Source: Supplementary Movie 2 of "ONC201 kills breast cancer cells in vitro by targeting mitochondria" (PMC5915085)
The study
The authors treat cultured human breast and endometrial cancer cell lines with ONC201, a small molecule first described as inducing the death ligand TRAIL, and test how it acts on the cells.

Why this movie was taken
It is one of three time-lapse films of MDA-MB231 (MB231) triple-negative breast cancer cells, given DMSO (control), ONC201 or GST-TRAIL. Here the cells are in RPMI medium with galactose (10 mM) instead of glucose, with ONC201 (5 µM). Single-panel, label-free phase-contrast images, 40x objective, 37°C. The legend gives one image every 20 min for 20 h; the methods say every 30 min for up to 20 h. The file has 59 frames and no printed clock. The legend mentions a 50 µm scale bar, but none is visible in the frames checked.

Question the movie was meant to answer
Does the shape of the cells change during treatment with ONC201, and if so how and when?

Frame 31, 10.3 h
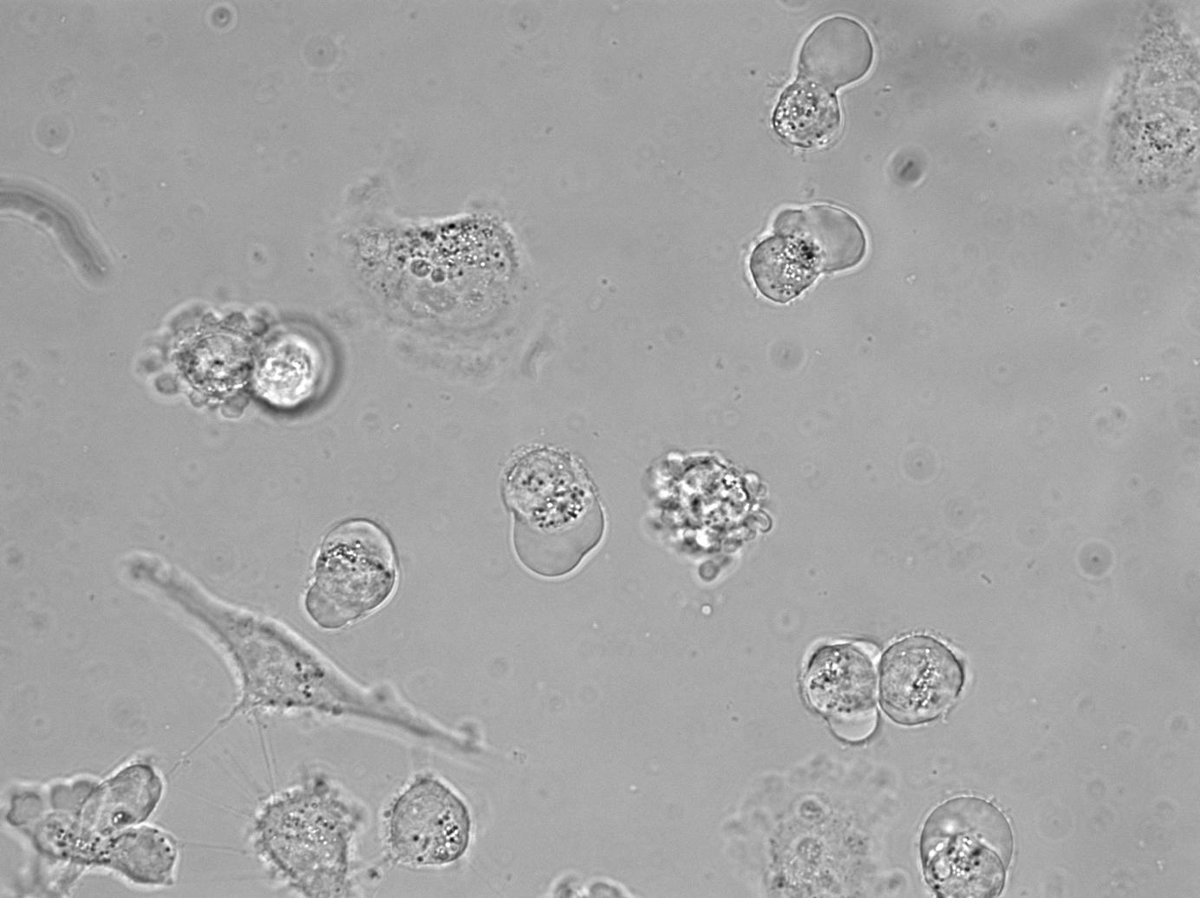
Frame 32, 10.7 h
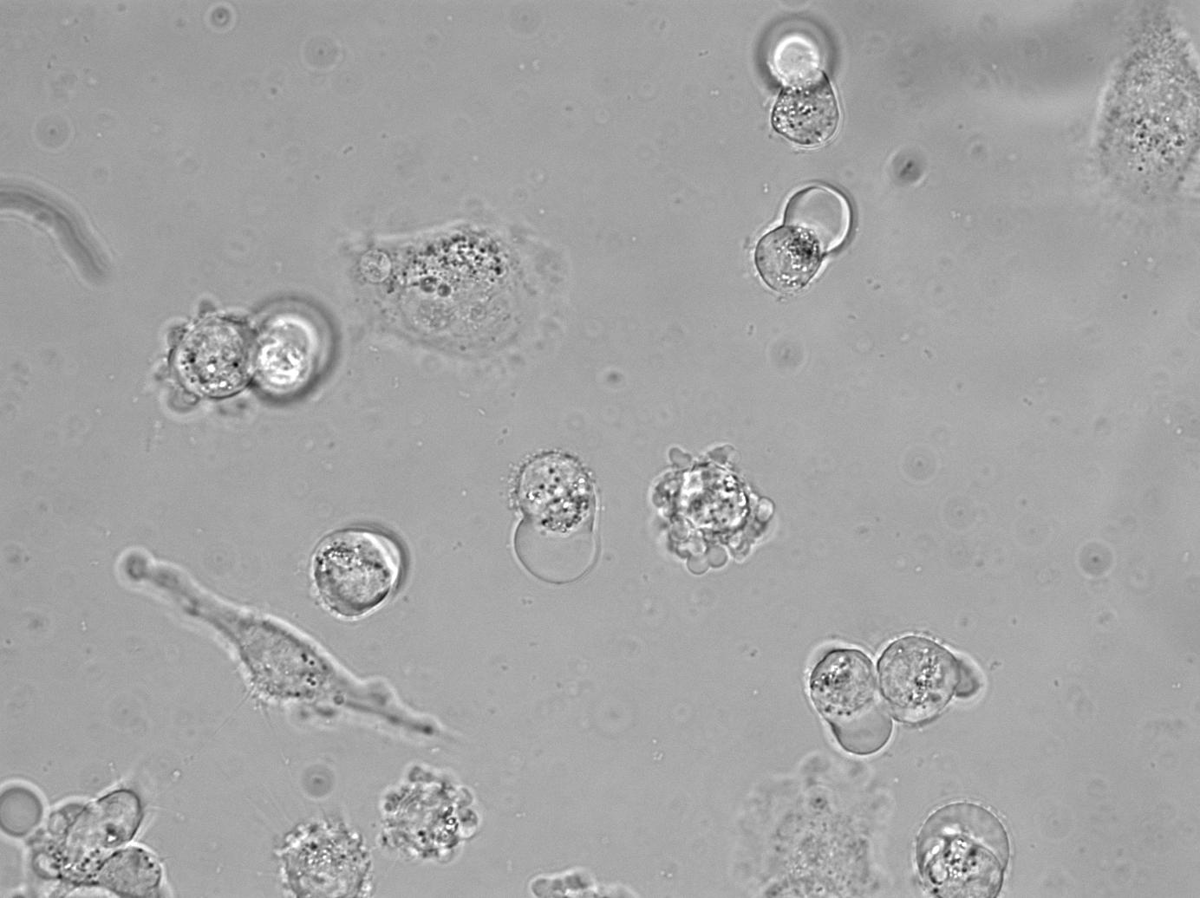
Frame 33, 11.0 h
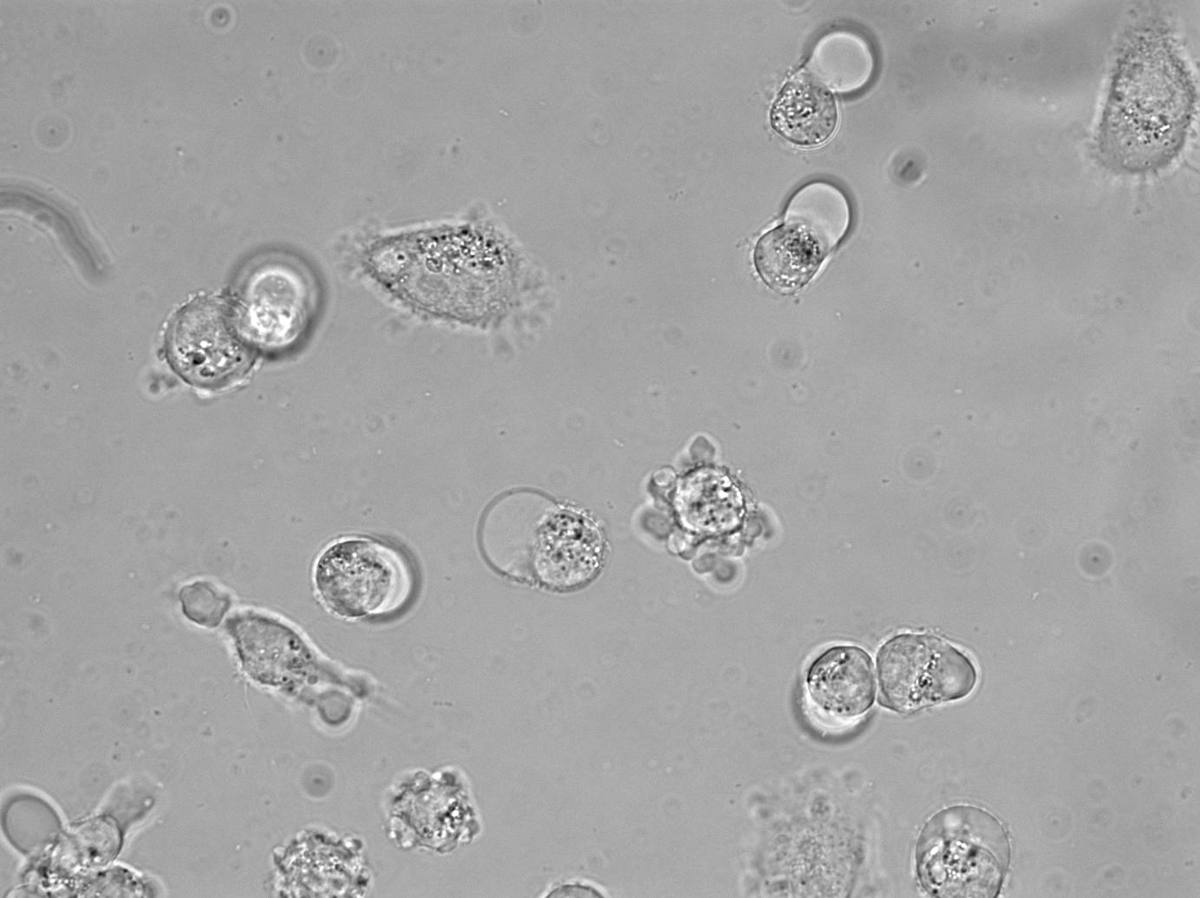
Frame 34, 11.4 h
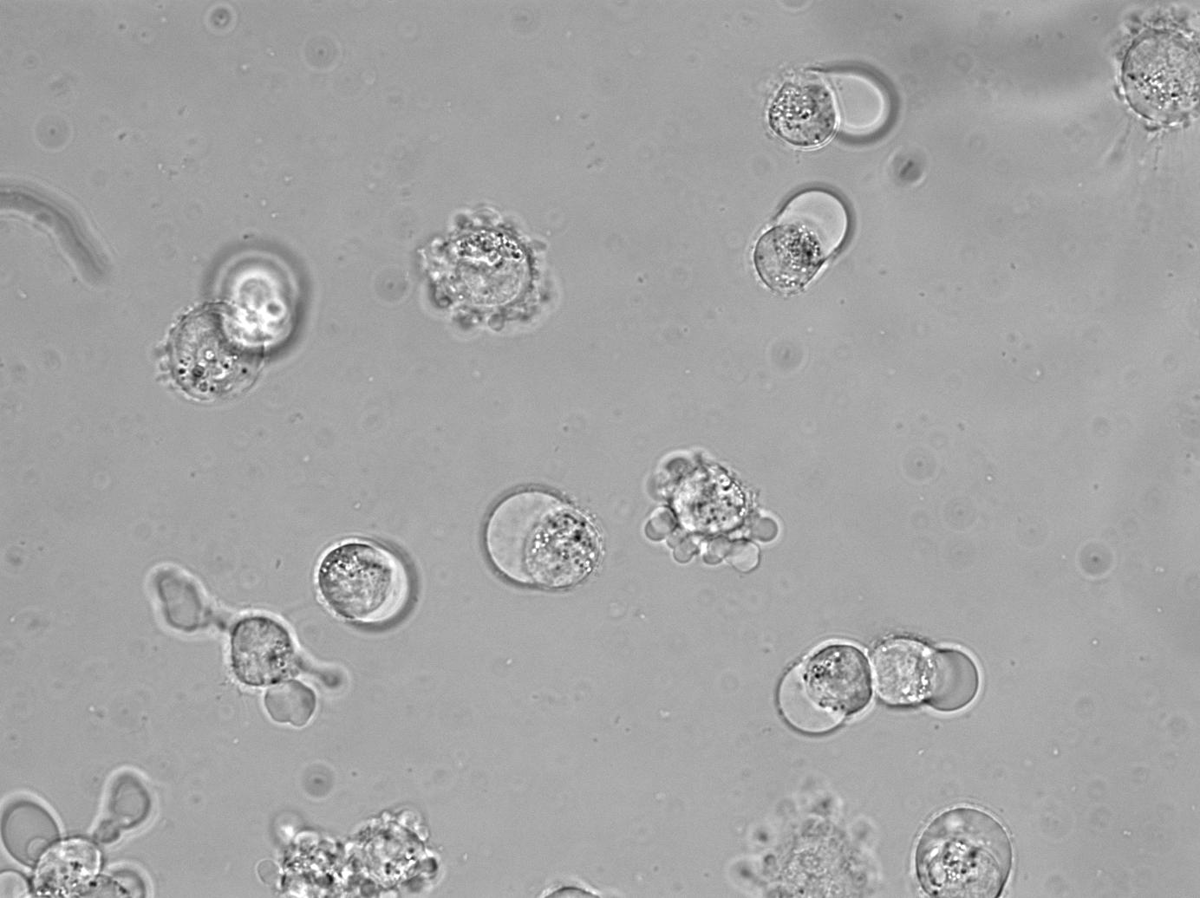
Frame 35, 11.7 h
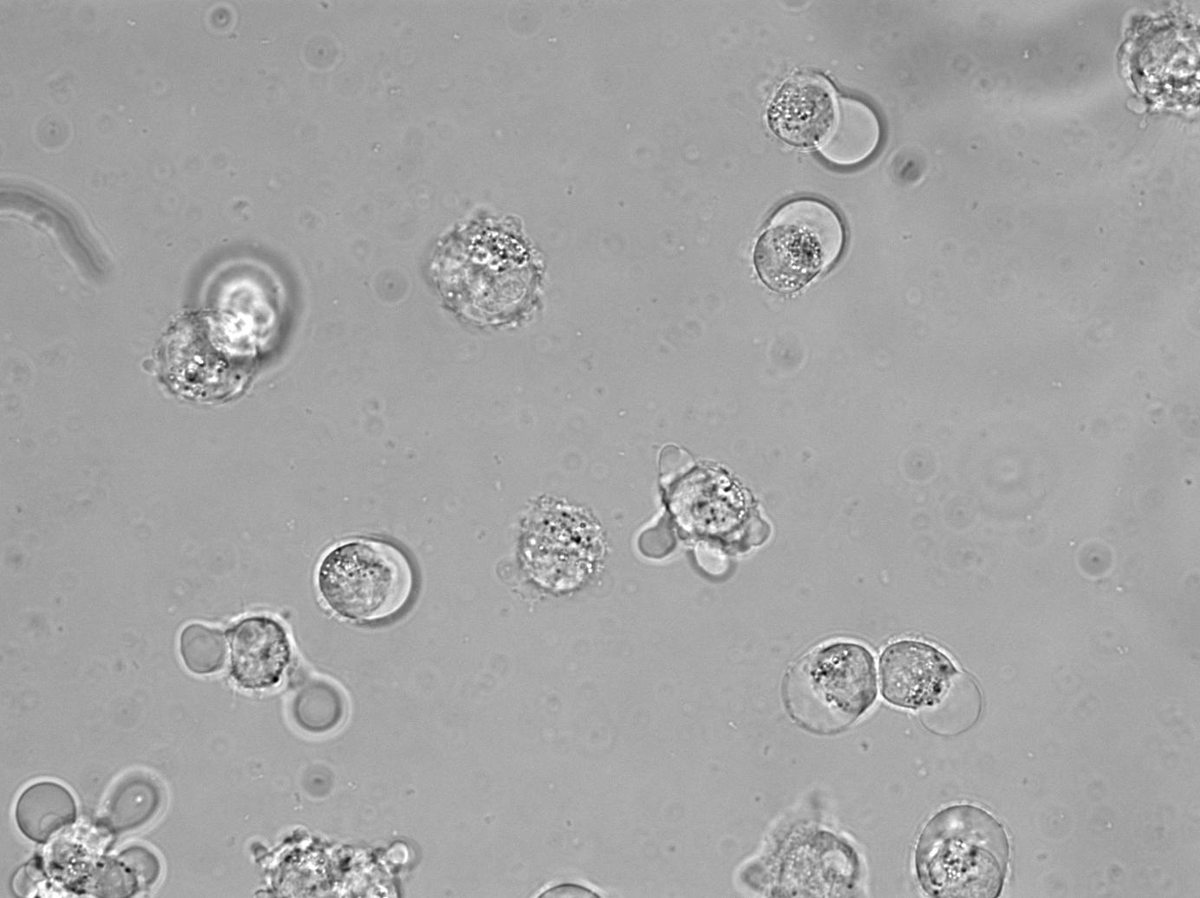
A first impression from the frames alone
A single large balloon travels around a nearly stationary dying cell body, resembling a circus movement. Seen: from 10.3 to 12.4 h the uppermost cell's clear bulge moves from above the granular body, over its right side, to its lower right. The granular core stays in almost the same place. The neighbouring upper-right cell's bulge keeps its side over the same period, and the lower-right pair's bulges also swing. Earlier notes called this rolling. Established: blebs can travel around a cell when membrane peels from the cortex at one end and re-attaches at the other (circus movements in some blastomeres and blebbing cells). Inference: if the core does not rotate with the bulge, membrane-cortex attachment is still being remodelled about 3-4 h after blebbing began, which a passively swelling corpse should not do. A cell pivoting on one residual adhesion would look similar.

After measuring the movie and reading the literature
A bubble circles a non-turning dying cell
In two of six drug-treated cancer cells measured shortly before they collapse, one large clear bubble shifts by about 80 to 120 degrees around the cell's edge within an hour while the granules inside do not turn, so the cell is not simply rolling.

The tests that would settle the cause (actin and membrane markers, a myosin inhibitor, 10-30 s frames) cannot be run on this film, so what follows establishes a movement, not its motor.

Breast cancer cells given ONC201 in galactose medium round up, bleb, gather large clear balloons and then collapse. The first reader saw the uppermost cell's balloon change side while its granular body stayed put, and asked whether the cell was merely rolling.

It is not. The stage is steady to 0.2 px. From frame 32 to 35 the balloon moves clockwise by 45, 40 and 36 degrees, while the granules fit best with no rotation at each step (correlations 0.65-0.79 against 0.21-0.23 for other angles). The method recovers a synthetic 60-degree turn. Directly from 33 to 36 the balloon moves 74 degrees and the core none; longer comparisons are too weak. Hand-read neck edges shift too. The left cell of the lower-right pair does the same (+78 degrees, core 0-6).

Across six balloon-bearing cells measured, two show this, the cell below the uppermost one does not (core also unturned), and three cannot be decided because their cores match poorly. So it is not a rule.

Two corrections to the first reading: the balloon first steps back 35 degrees, rising out of focus, and movement is over by frame 35. The neck then opens, the balloon surrounds the core and collapses by frame 40.

A narrow neck that shifts and later vanishes fits a cortex that still contracts and re-attaches. But frames 20 minutes apart cannot separate one travelling bleb from several at neighbouring sites; a 150-degree jump in the pair's left cell looks like a new bleb. A clear crescent behind the neck leaves re-attachment unproven and a slipping membrane sac possible. 'Circus movement' is a resemblance.

Drug specificity is not shown: one dying DMSO cell shifts its balloon by 42 degrees over an unturned core, then stops without collapsing. In the TRAIL movie I saw clusters of small blebs, not tracked. Nor is the travelling needed for collapse, since the neighbour collapses without it.

The supplement's still for Movie 2 matches this field, confirming the file. The paper reports ballooning and rupture; I found nothing on movement in its text passages, Figure 1E, Supplementary Figure 8G or the movie stills. Its ATP values come from 48-72 h. The nearest opened work, cortical waves circling mouse blastomeres, concerns living cells. This is a known kind of behaviour measured in a few dying cells.

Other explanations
1. Rigid rolling or pivoting. Against in 2 of 2 clear cells: granules 0-6 deg while the balloon moves 33-45 deg per frame, by a method that recovers a synthetic turn. About 3% there; open for the mid-field cell and the pair's right cell.
2. Balloon swinging passively on a fixed neck. For: movement in depth at frame 32. Against: neck edges shift in the uppermost cell, though read by hand in one cell; neighbour keeps its side at the same times. About 10%.
3. Separate blebs forming and retracting at new sites between frames. For: 20-min sampling, many bulges at 26-30, step back at 31>32, 150-deg jump in the pair's left cell. Against: one balloon of similar size at neighbouring angles in three steps. About 40%; still implies a working cortex.
4. Loose membrane sac slipping round a passive core. For: end state is a sphere round an off-centre core; crescent at 35-36. Against: in 32-35 membrane hugs the opposite side with a narrow neck. About 15%.
5. Drift or focus artefact. Drift at most 0.2 px; focus changes brightness, not side. Under 2%.

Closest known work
Nearest opened: PMC8982894 (passages): periodic cortical contraction waves travel around mouse blastomeres. Same: a cortical disturbance circles a round cell. Differs: living embryos and waves, not a large bleb on a dying cancer cell. What is left as new: the measured shift of the balloon over an unturned core in dying cells.
PMC5915085 (source, passages): same cells and balloons, no movement described.
PMC4632591 (opened by keyword): model of bleb retraction; no circus movement found in passages.
PMC6414319 (passages): dynamic versus apoptotic blebs in stem cells; no travelling bleb found in passages.
Abstract or opening seen only: PMC3513597 (oncosis with ATP loss, swelling, blebs, rupture), PMC9016622 (MDA-MB-231 dynamic blebbing), PMC4328143 (stable balloon-like bleb driven by contractility).
PMC2064524 (bleb cortex reassembly) could not be opened. Circus movements themselves are cited from established knowledge; seven bleb or circus searches returned no opening describing them in dying cells.

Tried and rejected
Rigid rolling: rejected in the two clear cells. Drift: rejected. Debris on the far side as a test of anchoring: correlation 0.25-0.64 with 1-2 px shifts, too weak. Direct 32>35 and 32>36 core match: too weak alone. Brightness loss as a sign of leak: not separable from focus. General rule for all balloons: not supported, 2 of 6. Drug specificity: not supported. Movement arrest as a necessary switch to rupture: not supported, since the neighbour collapses without travelling and the DMSO cell stops without collapsing by the end. Common turning sense: too few cells and possibly aliased.

